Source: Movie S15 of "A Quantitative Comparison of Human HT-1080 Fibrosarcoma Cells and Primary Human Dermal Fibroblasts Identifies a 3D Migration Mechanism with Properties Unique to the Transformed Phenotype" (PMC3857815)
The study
The authors embed cells in a defined 3D poly(ethylene glycol) hydrogel ("synthetic ECM"), crosslinked with peptides that matrix metalloproteinases can cut and carrying RGD peptides for adhesion. They measure cell movement, shape and adhesion, and vary gel stiffness, RGD concentration and matrix type, including collagen.

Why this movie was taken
It shows the lower-modulus gel (140 Pa shear modulus, 1500 µM RGD peptide), one of the matrix conditions compared. The cells are HT-1080s, with no inhibitor mentioned. No fluorescent marker is mentioned; the image is greyscale and cells appear dark. Each frame is a minimum intensity projection of a 300 µm thick stack from the middle of a gel about 1000 µm thick, so cells at different depths appear together. Single panel, 15 min per frame, 24 frames, clock in h:min from 00:00 to 05:45. Scale bar 100 µm.

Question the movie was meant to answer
What shapes do HT-1080 cells take in this softer gel, and do they change position over about 6 h, and if so how?

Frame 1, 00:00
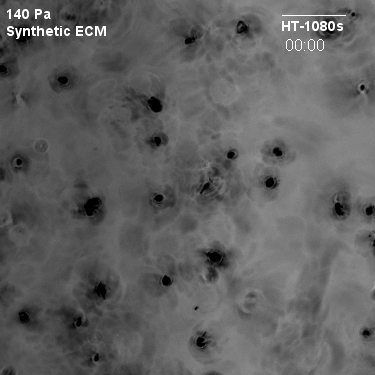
HT-1080 fibrosarcoma cells sit here as single, separately embedded cells inside a soft gel, and nearly all begin compact rather than spindle-shaped. Each must deal with a mesh whose pores, in PEG gels of this kind, are usually far smaller than a cell. To advance, it must either cut the peptide crosslinks with matrix metalloproteinases or push and deform the network. RGD peptides give its integrins something to hold, and actomyosin can then pull on those attachments or squeeze the cell body forward. At 140 Pa the gel should resist both pushing and pulling only weakly, so the experiment asks which shapes the cells adopt and whether they travel.

At time zero most cell bodies are rounded, roughly 15–25 µm across. A few have irregular or spiky margins, and one near the centre is narrow and slanted, so some have probably begun to extend protrusions. Larger lobed bodies could be touching cells, dividing cells, or cells overlapping at different depths, since the projection merges 300 µm of gel; the soft haloes around cells are mostly defocus, not spread lamellae. One frame cannot separate resting round cells from cells moving in a rounded, amoeboid-like way; that needs displacement over time.

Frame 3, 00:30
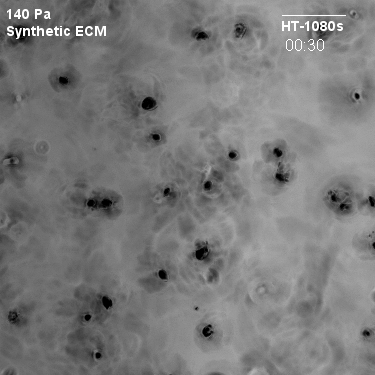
Several HT-1080 cells are already translocating while staying compact, so at least some of the round cells are motile rather than resting. Individual bodies near the centre, lower left and upper edge shift roughly 15–25 µm, about a cell diameter, in half an hour. They head in different directions while other cells and a small particle stay put, which rules out bulk gel drift. None draws out into a long spindle: the slanted central cell rounds up and the spiky lower-left cell smooths into a short oval as it moves, so those protrusions were transient.

This probably reflects actomyosin contraction and short-lived protrusions driving a rounded body through a gel it can easily deform. Protease cutting is probably needed as well: in a companion movie of these cells in a stiffer 220 Pa gel, a matrix metalloproteinase inhibitor nearly stops them. Whether the softer gel still requires cutting is not shown here.

The large lobed body left of centre resolves into two similar-sized bodies, touching at 00:15 and about 25 µm apart now; another near the right side also becomes two. Division is plausible, but separation of touching cells is not excluded.

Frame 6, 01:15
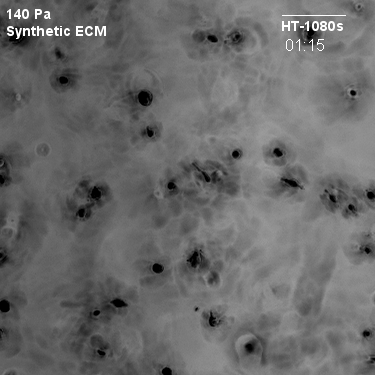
Some HT-1080 cells now elongate, so the compact shape noted earlier is one phase of a changeable shape rather than a fixed mode. The lower cell of the pair right of centre narrows into a tapered spindle about 40 µm long by 01:15, and the central cell sends out a thin process. The lower-left cell, which had smoothed into an oval, becomes pointed at both ends while advancing about 20 µm. Another, below centre, rounds fully at 00:45, then turns ragged again as it shifts.

This probably reflects actin-driven protrusions gripping RGD through integrins, alternating with actomyosin retraction. Weak resistance from the gel would help, though proteolysis may also open space.

Elongation is not required for movement: the upper-edge cell travels about 17 µm while staying oval, whereas several round cells move less and one in the upper left stays put. Both earlier pairs keep separating, to roughly 38 and 33 µm, and their members now move independently; their origin remains unresolved.

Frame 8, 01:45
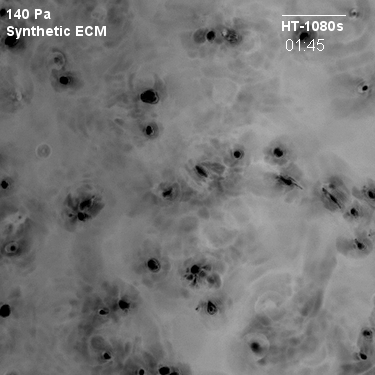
HT-1080 cells are cycling between elongated and compact shapes as they move, and in some the body follows its own protrusion. The central cell, whose thin process pointed up and away from its body at 01:15, shifts about 13 µm along that line and is shorter by 01:45. Below centre, a ragged cell still has a club-like process behind it at 01:30; by 01:45 that process is gone, the body is roughly 17 µm from its 01:15 position, and several short fingers project ahead. This probably reflects integrin-held protrusions pulling forward while actomyosin retracts the rear, though matrix cutting cannot be assessed.

The spindle right of centre persists, while one member of the far-right pair stretches to about 40 µm with little net travel. A small round cell at the upper right instead moves about 20 µm, so elongation and displacement remain loosely coupled.

The left pair is no longer separating: the upper cell elongates at 01:30, then closes the gap to roughly 20 µm, showing that its direction can reverse.

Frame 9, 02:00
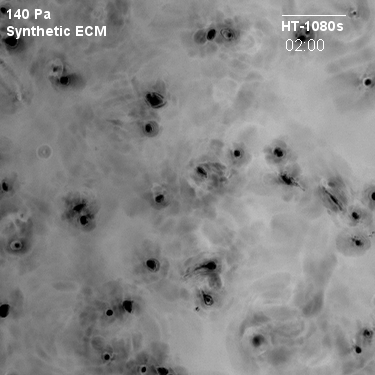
One HT-1080 cell now moves its body well before its rear lets go. The ragged cell below centre moves its rounded body about 25 µm in 15 minutes, its largest step so far, while trailing a tapered tail roughly 40 µm long back across its former position. The front has probably advanced while integrin attachments still hold the rear, so retraction lags without holding the body back. The fine strands fanning from the tail could be retraction fibres, gel strained by traction, or out-of-focus copies of the tail, because the projection merges many depths. This corrects my earlier reading: most of its short fingers pointed away from its eventual path, so they were probably exploratory and have been withdrawn.

Its teardrop-shaped neighbour instead moves about 14 µm toward its pointed end, consistent with a leading protrusion. The cell left of centre becomes more compact as it shifts about 17 µm, and a small lower-left cell rounds up while moving about 10 µm. The far-right spindle barely travels, so elongation alone still does not predict displacement.

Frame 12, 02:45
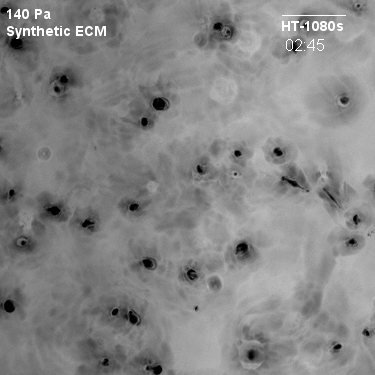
Compact HT-1080 cells now make the longest moves while the spindles almost stall. The tailed cell below centre withdraws its tail within 15 minutes, then travels as a blunt, rounded body, about 55 µm in all at roughly 17–22 µm per frame on a nearly steady heading. Losing the tail brings no faster step, so the attached rear was not limiting its speed. Its neighbour continues about 45 µm in the direction its pointed end faced, losing the teardrop shape. Sustained direction in these two suggests stable front–rear polarity, probably with actomyosin squeezing the body forward through yielding gel; adhesion and matrix cutting may still contribute.

The small upper-right cell covers a similar distance but turns back on itself: it stretches briefly at 02:15, then retraces and overshoots its position of 01:30. Its polarity has flipped, so fast movement and a steady heading are separate properties.

Right of centre, the earlier spindle, ragged at 02:00, stretches again to roughly 45 µm beside the far-right one, yet neither travels far. Both ends may be gripping RGD and pulling against each other. Shape alone is still not decisive: two nearby compact cells stay put, and the left pair's upper cell elongates while moving about 38 µm, reopening the gap to nearly 60 µm.

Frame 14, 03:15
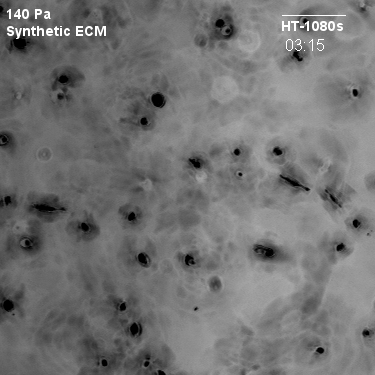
HT-1080 cells now show that elongation can either accompany travel or hold a cell in place, so my contrast between fast compact cells and stalled spindles was too sharp. The longest clear move is about 35 µm, by the large rounded cell below and right of centre. It keeps a similar pace as it becomes oval and then stretches to roughly 40 µm along its path, as expected if a front advances ahead of a lagging rear; a second, overlapping cell could add to its length.

At the left, a ragged cell instead draws out into a spindle nearly 60 µm long, mostly after 03:00, while its body slows and shifts only about 15 µm. Its neighbour rounds up, and the two spindles right of centre barely travel. Anchored ends pulling against each other would probably explain this slowing, though adhesion is not visible.

Compact movement continues: a lower-right cell covers about 27 µm, while two round cells near the centre stay put. Across the population, shape and motility remain individually variable.

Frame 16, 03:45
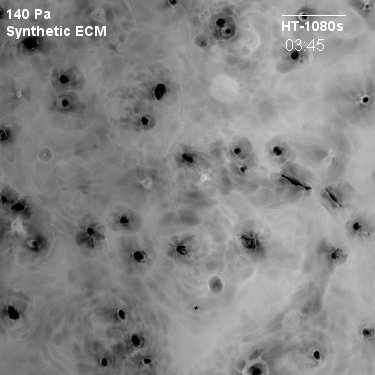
HT-1080 spindles can release one end and travel, so the elongated shape at 03:15 was only a pause for at least one cell. The long spindle at the left shortens from nearly 60 µm to a compact body of about 20–25 µm while that body moves roughly 40 µm toward the left edge. Its trailing end withdraws roughly 35 µm by 03:30, while its leading end advances much less, as expected if integrin grip fails at the rear and actomyosin pulls it in; my anchored-ends explanation can therefore only be temporary for this cell. The spindle right of centre still stays put and long.

A stretched front does not commit a cell either. The large cell below and right of centre shortens and backs away from the direction it had extended, its body shifting nearly 30 µm, then becomes ragged with several short processes. The left spindle's rounded neighbour moves only about 10 µm but develops radiating lobes, then one straight process about 25 µm long. These are probably exploratory protrusions, although gel strained by traction or out-of-focus outlines could contribute to the fan. Near the right edge, the small round cell that turned back by 02:45 is moving outward again, about 20 µm.

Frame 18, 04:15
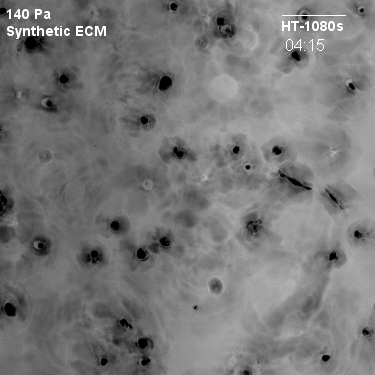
HT-1080 cells can turn a side process into a direction of travel. The lobed cell at the left, which I had read as probing, moves its body about 35 µm toward and just past the tip of its single straight process. It is drawn out along that line at 04:00 and by 04:15 has a compact body with short lobes ahead, so that process was probably a leading protrusion, with integrin grip at its tip and actomyosin pulling the body after it.

Other shapes move too. The ragged cell below centre covers about 28 µm toward a rounded neighbour that hardly moves, while the large ragged cell right of it shifts about 25 µm upward, carrying on from its recent retreat and becoming rounder. Near the right edge, the small round cell turns back yet again, travels about 30 µm and only then elongates; its repeated reversals suggest a polarity that keeps flipping.

The long spindle right of centre instead lengthens from roughly 50 to 60 µm, mainly at one end, without relocating. Opposed grip at its two ends would probably explain this. Streaks beside its neighbouring spindle could mark gel strained by traction, but out-of-focus copies of a cell look similar in such a projection, so pulling cannot be read from them.

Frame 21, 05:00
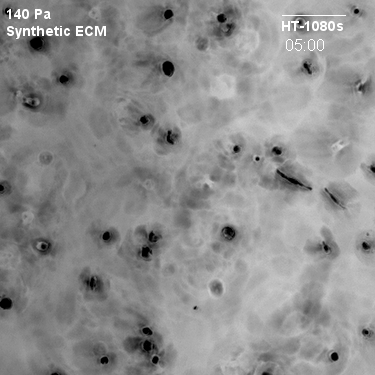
HT-1080 cells now travel substantially in all three forms: smooth and compact, branched, and briefly elongated. The large cell below and right of centre is drawn out obliquely by 04:30, pulls in along that axis, and is nearly round by 05:00, about 40 µm from its start. This fits a front gripping RGD before actomyosin brings in the rear. The central cell, alternately stretched and compact, covers about 25 µm on a similar heading to the thin process it sent out at 01:15.

The lobed cell at the left repeats its earlier behaviour. A straight process again points down its path at 04:30 and the body follows it, about 40 µm in all, quickening from roughly 8 to 20 µm per frame with short processes still present. Branching therefore doesn't prevent directed travel; probably the adhesions on one side dominate, or the gel yields more easily there. The large, smooth oval cell above centre moves about 22 µm with no obvious extended process, so body contraction may contribute more.

Both spindles right of centre remain anchored and long, while several round cells stay put. The pair below centre closes from about 40 to 28 µm and both become irregular, but contact guidance cannot be inferred from a projection.

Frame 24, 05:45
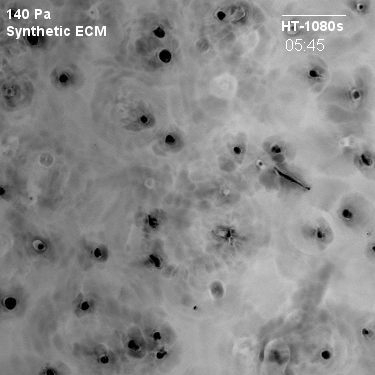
An HT-1080 spindle lets go and relocates within one frame, so the anchoring I described for both spindles was temporary for one of them. The farther-right spindle is still about 45 µm long at 05:15. By 05:30 it is a compact body about 33 µm away, near the end facing away from its neighbour, where it then pauses. This probably reflects adhesion failure at one end and actomyosin recoil towards the other; rounding for division would not explain the displacement. The remaining spindle stays put, about 60 µm long.

The nearly round cell below and right of centre does the opposite, sending out radiating processes by 05:15 without travelling; they are probably exploratory, with no side dominating. The converging pair reverses, separating from about 25 to 60 µm, so approach didn't commit them to contact. A ragged lower-left cell moves about 37 µm and becomes compact.

Over six hours, these cells switch among rounded, branched and spindle shapes, and none is a fixed mode of movement.

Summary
HT-1080 cells embedded singly in the soft gel change shape repeatedly, and many migrate without settling into one form. They probably extend actin protrusions, grip RGD through integrins, contract with actomyosin and cut the matrix, but none of these molecules is visible. Nearly all start compact (00:00), and by 00:30 some move about a cell diameter while staying rounded. Spindles and ragged forms appear by 01:15–01:45. Around 02:00 one cell trails a long tail, withdraws it, then travels as a compact body until 02:45; it stretches forward at 03:15, then backs away. Elongation can accompany travel or slow it: one spindle at the left slows at 03:15, then pulls in and moves by 03:45, and another lets go between 05:15 and 05:30. A lobed cell follows its straight process by 04:15 and another by 04:45. At 05:45 most cells are compact, one bears radiating processes, and one spindle right of centre remains, about 60 µm long. Some round cells barely move throughout.

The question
The movie answers the question partly. Shapes are clear: most cells are rounded or compact, often with short processes, and a minority are spindles (00:00, 01:45, 04:15, 05:45). Many change position, over tens of micrometres and in different directions, while a particle and some cells stay put, so the gel is not simply drifting. The large oval cell above centre backtracks, then moves about 42 µm between 04:15 and 05:45, ending round. The central cell travels about 65 µm between 02:45 and 05:00, roughly along the heading of its 01:15 process. Other cells advance along protrusions (04:00–04:15) or by releasing one end (05:15–05:30). The molecular mechanism stays unresolved here; in the study's 220 Pa gels, cells barely move with a matrix metalloproteinase inhibitor, with a myosin II inhibitor or without RGD, so all three are probably involved. Movement in depth and, without a matched gel in this movie, the effect of stiffness remain open.

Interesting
First, a small round cell at the upper right shuttles: its steps add up to about 240 µm, yet it stays within roughly 40 by 30 µm and ends about 16 µm from its start. It may be repolarising at the ends of a cavity or track it has opened; breast cancer cells confined on short adhesive lanes run back and forth in this way (PMC7153896). Confidence is high for the repeated reversals, low for the cause, since random turning could look the same. A fluorescently labelled gel would show whether it reuses a track.

Second, one spindle collapses and reappears compact about 33 µm away within a frame (05:15–05:30). Stored tension may recoil when one end detaches. Confidence is moderate for the relocation and low for the cause. Imaging every few seconds with paxillin and F-actin reporters, with and without a myosin inhibitor, would test it.

Third, a round cell at the upper left stays within about 3 µm throughout while similar-looking cells migrate. It could be unpolarised, trapped by local gel, preparing to divide or dying. Confidence is high that it stays put in the projection, low on why. Viability and cell-cycle reporters, local gel mechanics and longer 3D tracking could separate these.

